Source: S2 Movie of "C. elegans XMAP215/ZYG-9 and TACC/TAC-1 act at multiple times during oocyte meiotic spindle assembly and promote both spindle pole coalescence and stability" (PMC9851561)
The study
The authors film oocytes inside whole, immobilised C. elegans worms by spinning disk confocal microscopy with a temperature-controlled chip. They use temperature-sensitive mutants to test when ZYG-9 (XMAP215 family) and TAC-1 (TACC family), which regulate microtubule stability, are needed during the oocyte meiotic divisions. These oocytes have no centrosomes.

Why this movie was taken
It shows one zyg-9(or1984ts) oocyte kept at 26°C, the restrictive temperature, throughout meiosis I; a control oocyte at 26°C is in a separate movie. GFP::TBB-2 (β-tubulin) marks microtubules and mCherry::H2B (histone) marks chromosomes. The caption does not give the colours; teal is probably microtubules and magenta chromosomes, as magenta is used for mCherry::H2B elsewhere in the paper. Single panel, Imaris view of z-stacks (1 µm spacing, 20 µm deep) taken every 10 s, played at 10 frames per second. No clock is printed. Scale bar 1 µm.

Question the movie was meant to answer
How do microtubules and chromosomes behave during meiosis I in this mutant at the restrictive temperature?

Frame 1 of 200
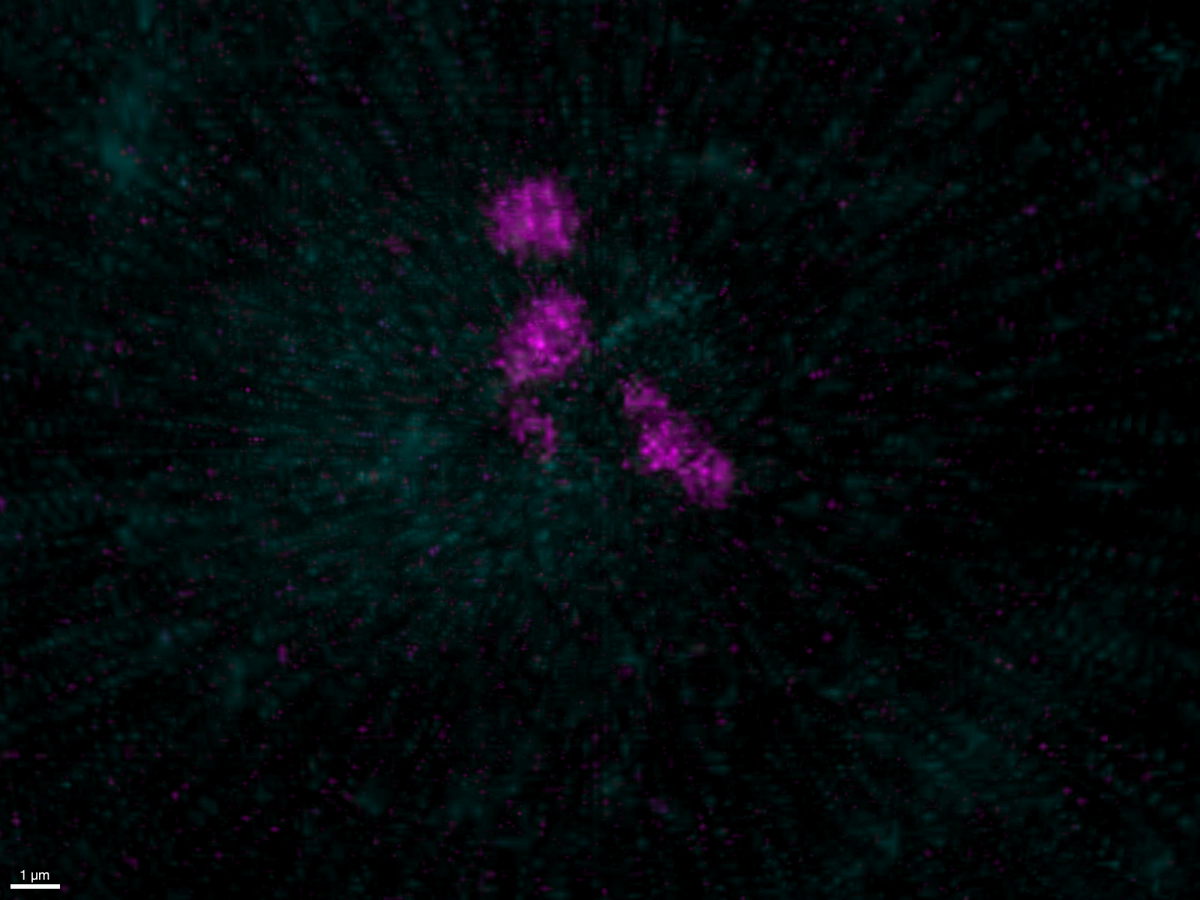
This is a C. elegans oocyte entering meiosis I, when it must halve its chromosome set and discard half into a small polar body. It normally carries six bivalents, paired homologs held together by a crossover. With no centrosomes, microtubules assemble around the chromosomes after the nuclear envelope breaks down: in wild-type oocytes they first form a peripheral cage, then their ends are gathered into several foci that coalesce into two poles. The bivalents align, and homologs separate at anaphase. ZYG-9 belongs to the XMAP215 family, which in other systems promotes tubulin addition at plus ends; TAC-1 is its partner. Here ZYG-9 is disabled by heat throughout, testing whether microtubules can still be organised into a bipolar spindle that separates chromosomes properly.

The oocyte has not yet built a spindle. H2B marks compact, condensed chromosomes in a few separate masses spread over roughly 6–7 µm, some probably overlapping bivalents, with no metaphase alignment. Tubulin is mostly a weak haze, with one faint streak beside the chromosomes that could be an early bundle; the fine radial texture is probably a processing effect, not an aster. This fits a stage near nuclear envelope breakdown, though no clear nuclear boundary confirms whether it has occurred.

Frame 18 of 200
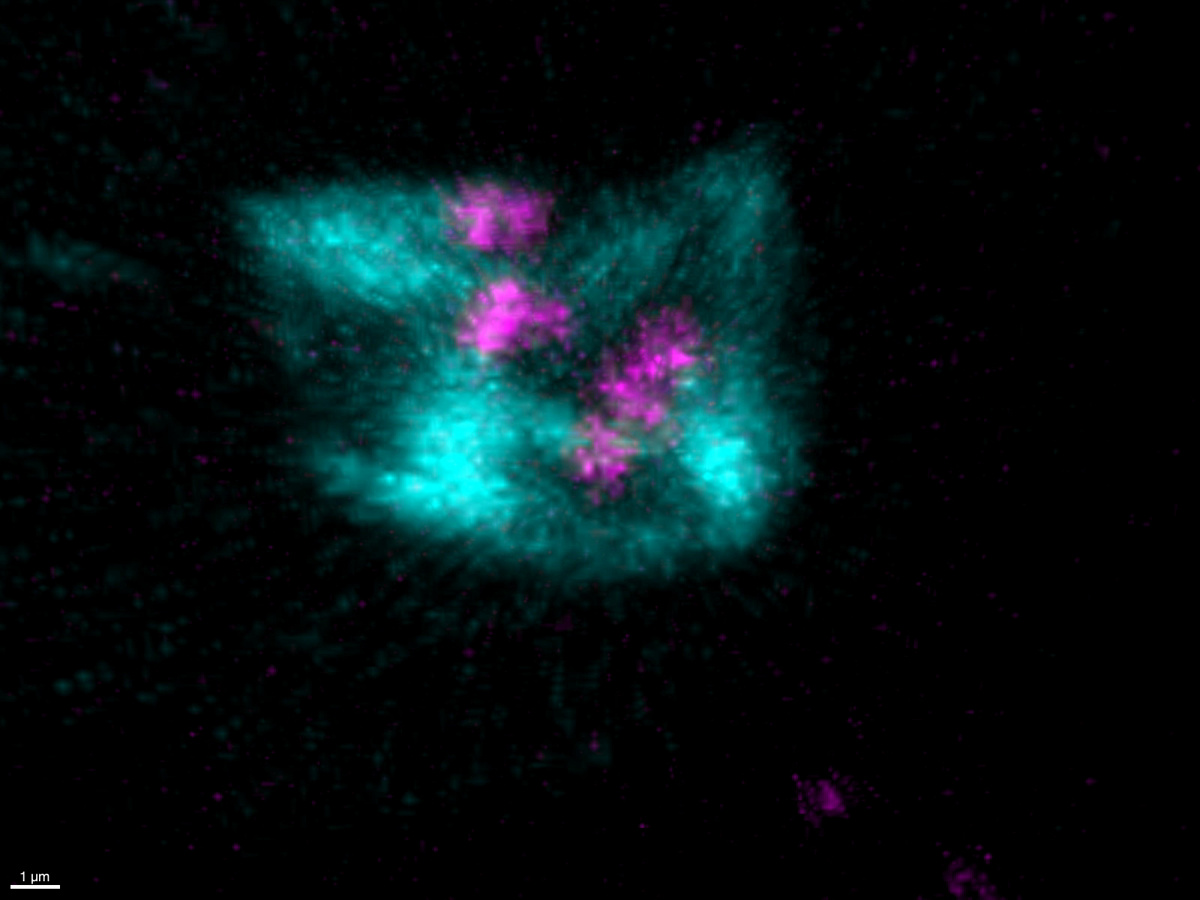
The oocyte has assembled a microtubule cage around its chromosomes in roughly two minutes and is starting to reshape it, so heat-disabled ZYG-9 does not prevent acentrosomal assembly itself. Tubulin first gathers into patchy arcs, then a near-continuous shell about 10 µm across. That places the first frame close to nuclear envelope breakdown and makes its faint streak more likely a genuine early bundle.

Bundles also appear to run through the interior beside the bivalents. After ZYG-9 knockdown, some cage bundles are known to leave the periphery and pass between chromosomes (PMC7328010), so this could be an early effect of losing the protein. It is not proven here, because bundles on the near or far face of the shell would look the same in this flattened view. By the end, the rounded shell has become angular, with tubulin concentrated at several corners, probably early pole foci formed as motors and crosslinkers gather microtubule ends. Several foci are also normal at this stage in wild type; the test is whether they coalesce into two.

The H2B masses remain compact and shift within the cage without aligning, perhaps because microtubules pull them in competing directions.

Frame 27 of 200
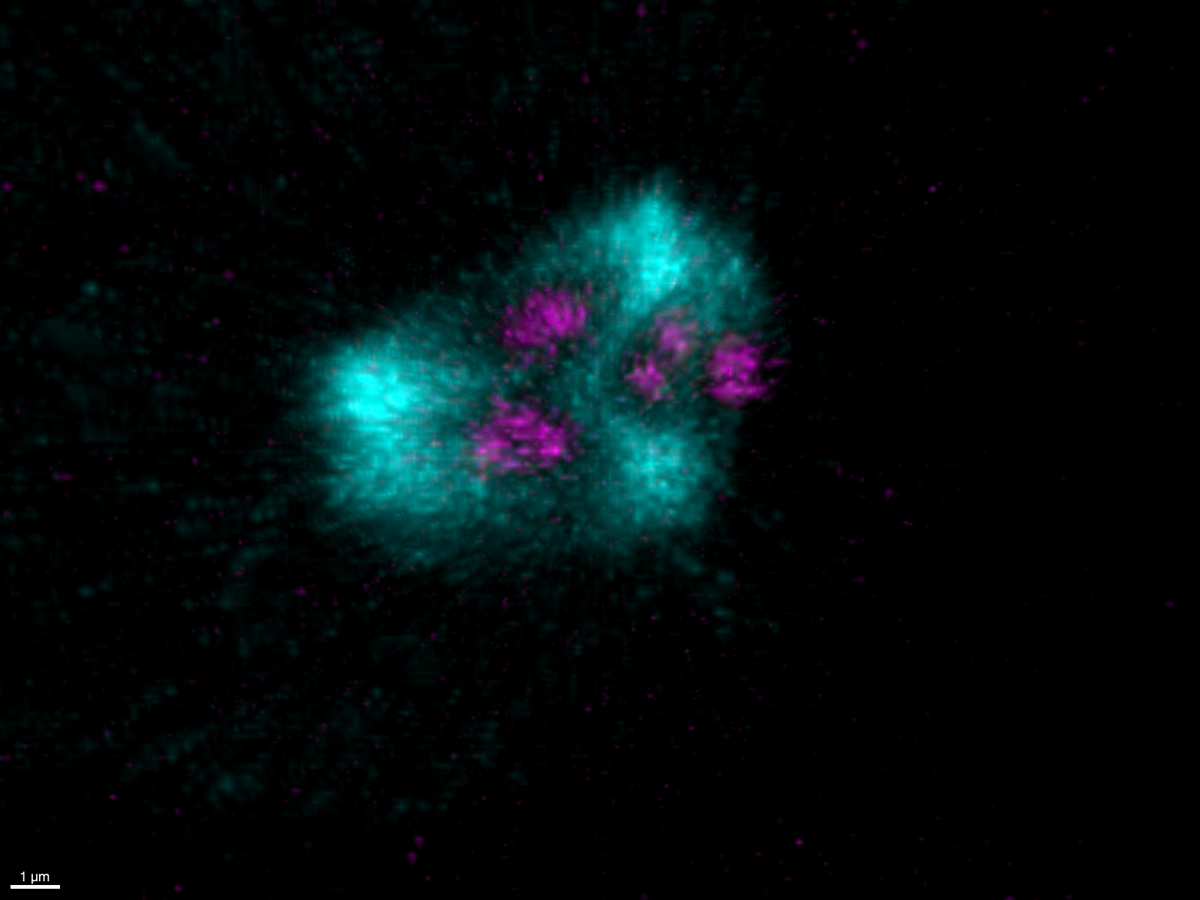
The oocyte is turning its angular cage into a compact multipolar spindle, so gathering and at least partial merging of pole foci still work without normal ZYG-9. Over about 90 seconds, the two tubulin concentrations on one side broaden into each other and become a single large focus, while the two opposite corners tighten into separate foci. The lower shell thins and the whole structure contracts from nearly 12 to below 10 µm across, probably as minus-end-directed motors and crosslinkers pull microtubule ends together.

Three main foci now surround the chromosomes. Wild-type oocytes also pass through multipolar stages, so this is not yet a defect; the test is whether the two smaller foci merge or persist as rival poles.

The bivalents lie between foci rather than on one plate. The outermost one is drawn inward while another settles at the margin between the two smaller foci, as if different pole pairs were positioning different bivalents. Several briefly look two-lobed, as expected of paired homologs, so this is not evidence of separation.

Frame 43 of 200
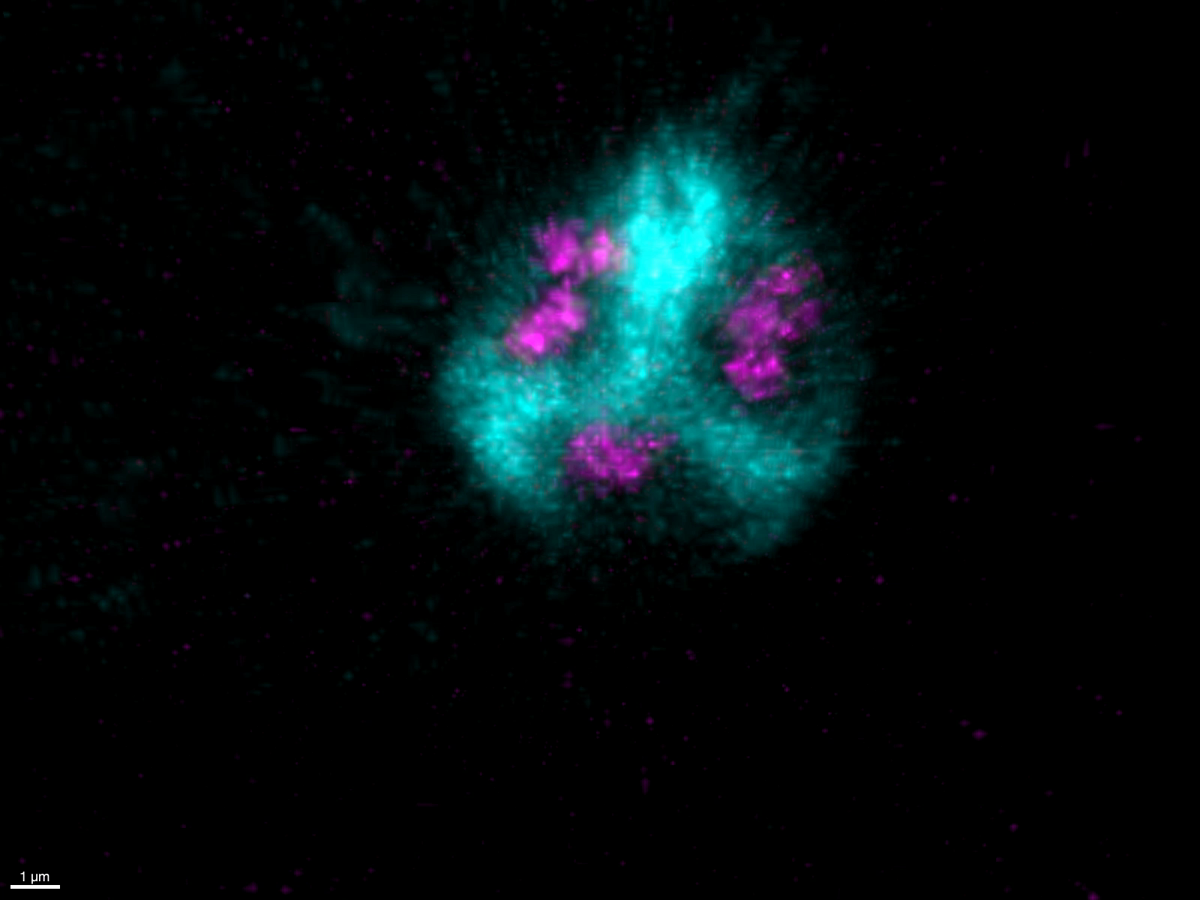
The oocyte is settling into a three-poled spindle instead of resolving to two poles. Over about 160 seconds the three tubulin foci draw closer, and the outline becomes rounder, about 9 µm across, but none of the foci merge. The two once-smaller foci persist as rivals, and one of them is now the strongest. Tubulin also builds up in the centre and joins the foci in a Y, probably overlapping bundles from different poles. Gathering microtubules into foci therefore works without normal ZYG-9, while the final coalescence is not happening so far. Wild-type oocytes also pass through multipolar stages, so only persistence would show a defect.

The six expected bivalents become resolvable midway as about three pairs of H2B masses, one pair in each gap between neighbouring foci. Each bivalent may be balancing between its two nearest poles, which would prevent a single plate. The pairs spread outward but stay compact, with no homolog separation.

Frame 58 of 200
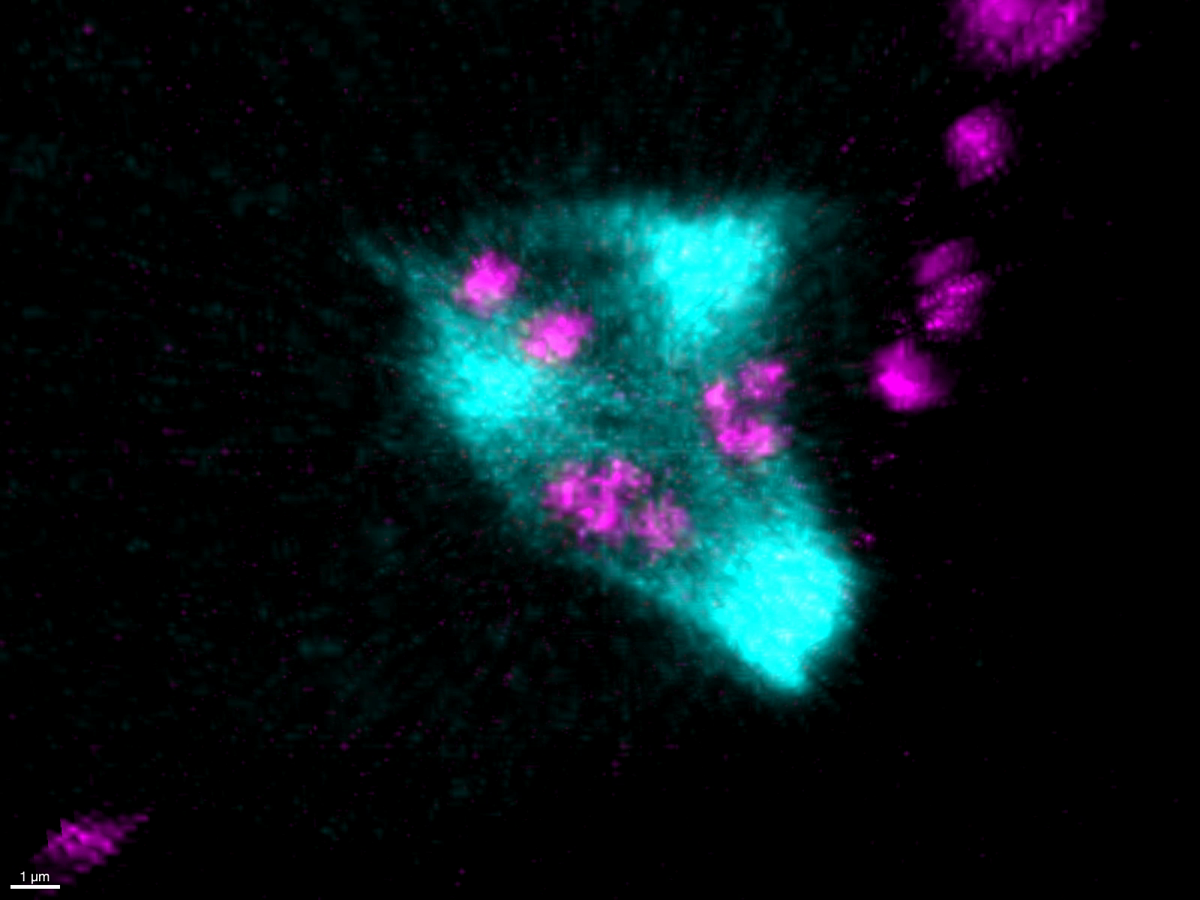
The oocyte is strengthening its three-poled spindle rather than resolving it. Over about 150 seconds the weakest tubulin focus becomes the strongest and moves outward, from roughly 5 to 7 µm from the other two, which stay about 5 µm apart. The rounded spindle becomes a long triangle, probably because outward sliding of antiparallel microtubules pushes established poles apart, although a tilt could exaggerate the change. The central Y sharpens briefly, then fades into a diffuse network as tubulin concentrates at the poles. Two foci now oppose one, so bipolarity would still be possible if that pair merged, but it has not.

The bivalents remain in three groups, one between each pair of poles. Several resolve as two lobes, probably paired homologs, but the lobes stay together, so this is not anaphase.

The H2B masses appearing outside the spindle are probably sperm or neighbouring cell nuclei, perhaps brought close by ovulation, rather than lost oocyte chromosomes, since the bivalent groups all remain.

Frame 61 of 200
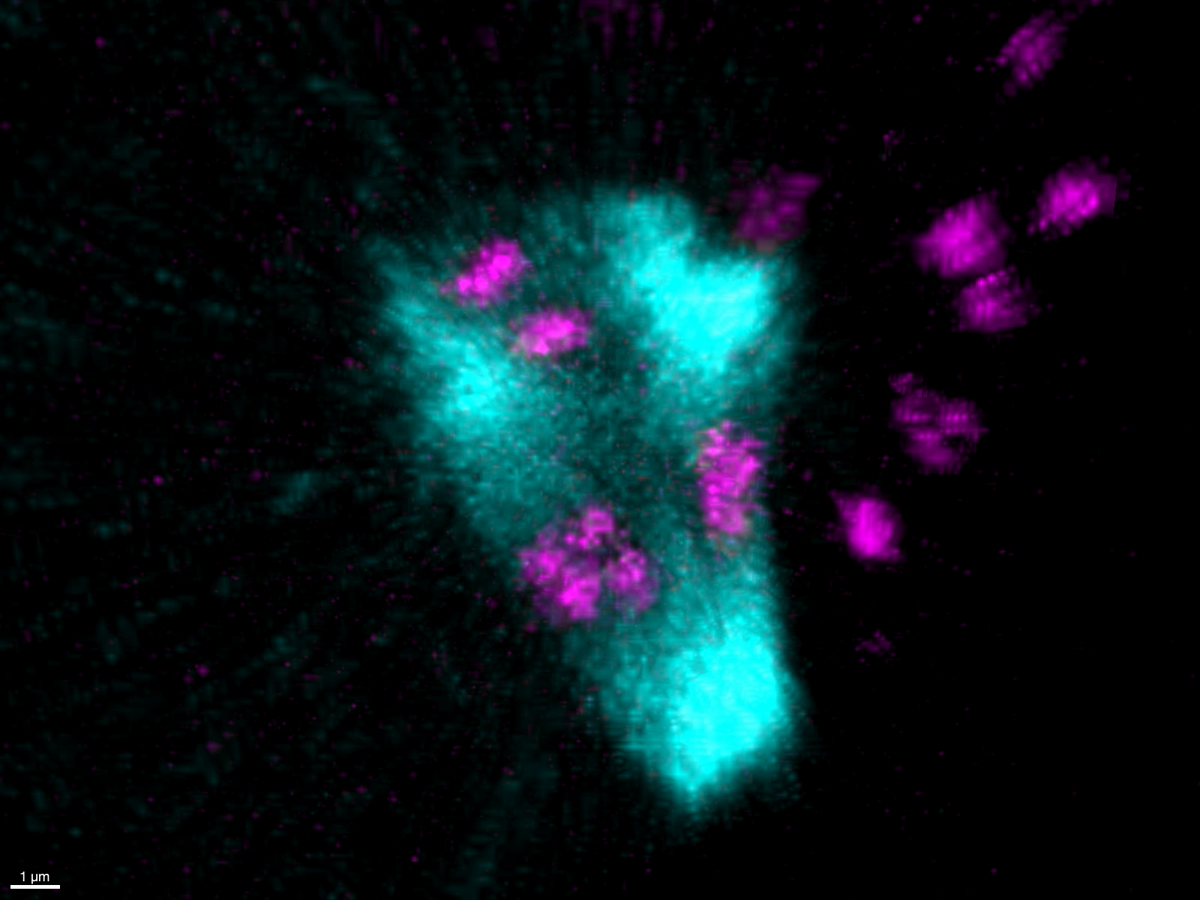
The oocyte stretches its three-poled spindle further within 30 seconds. The strongest pole moves from roughly 7 to more than 8 µm from the other two, mostly in the first 20 seconds, while that pair stays about 5 µm apart. Outward sliding could contribute, but H2B masses outside the spindle shift several micrometres in the same direction as that pole. Ovulation or sheath contraction is therefore probably deforming or tilting the oocyte. Their compact form and rapid displacement strengthen the case for sperm nuclei, including one now near a pole, perhaps at another depth.

The remaining pair still does not merge, and one pole becomes broader and two-lobed, which could be loosened focusing or a changed viewing angle.

All three bivalent groups keep their places between poles. The two bivalents between the closer poles now lie roughly along the pole-to-pole axis, as expected if opposite poles pull on their homologs. None of the groups splits toward opposite poles, so anaphase has not begun.

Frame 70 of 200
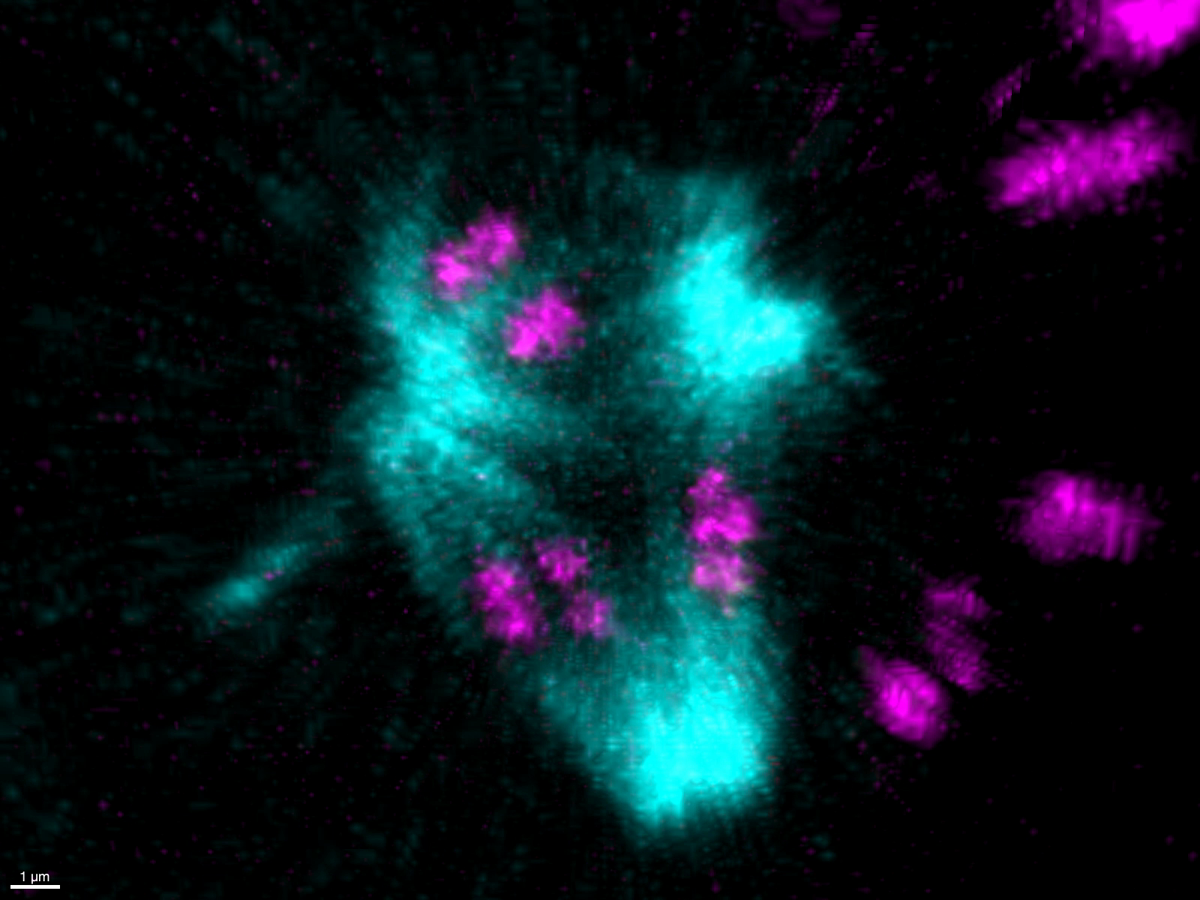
The oocyte is pushing its three poles further apart instead of merging them. Over about 90 seconds the two closer poles move from roughly 5 to 6 µm apart, and each lies about 9 µm from the third, making bipolarity by coalescence less likely. Tubulin thins in the spindle centre, leaving bundles mainly along the sides, probably as microtubules are drawn toward the poles and outward sliding separates them. One of the closer poles spreads along its flank and the other stays broad and notched, which suggests weakly held pole focus without normal ZYG-9.

The three bivalent groups remain between pole pairs. Their lobes become clearer, especially in two groups, but do not move toward opposite poles, so anaphase is not evident.

The outside H2B masses travel several micrometres while the bivalents barely move, supporting sperm identity and showing that their motion need not deform the spindle. A tubulin streak beyond one pole shifts and brightens, perhaps a cortical bundle.

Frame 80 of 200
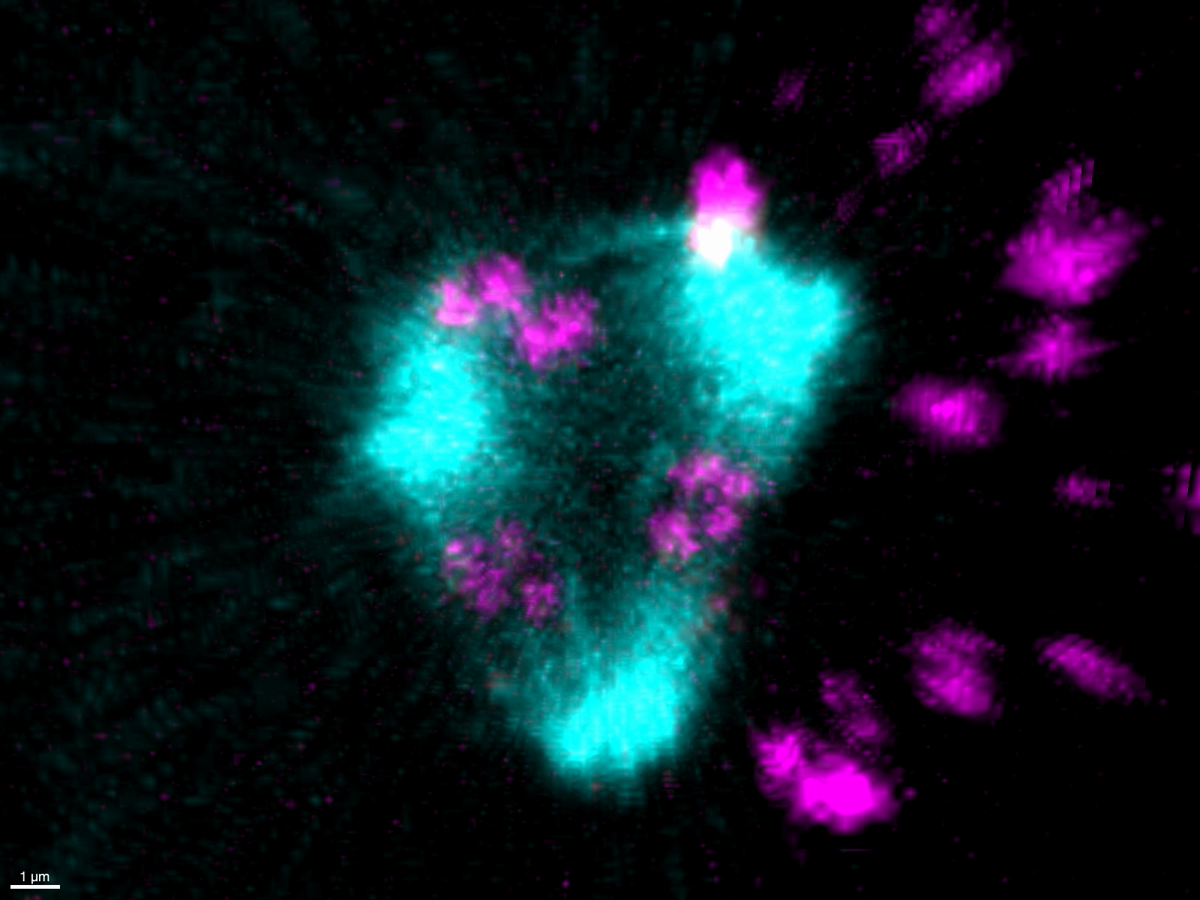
The oocyte keeps three separate poles but makes them more equal and compact, so the spindle still shows no move toward bipolarity. Over about 100 seconds the third pole draws in, from roughly 9 to 7 µm from one of the closer poles and slightly nearer the other, while that closer pair drifts to about 7 µm apart. The pole that had spread along its flank gathers into a tight focus, so the loosening I read as weak focusing was at least partly reversible. Tubulin empties further from the centre and remains at the poles and edges, including a thin bundle linking the two closer poles. Wild-type spindles shorten before anaphase, so this may be an uneven version, though a tilt could contribute.

The three bivalent groups stay between pole pairs. Their lobes become more distinct, perhaps homologs under tension or beginning to loosen, but none travels poleward.

A bright H2B mass arrives from outside and overlaps one pole, most likely a sperm nucleus at another depth.

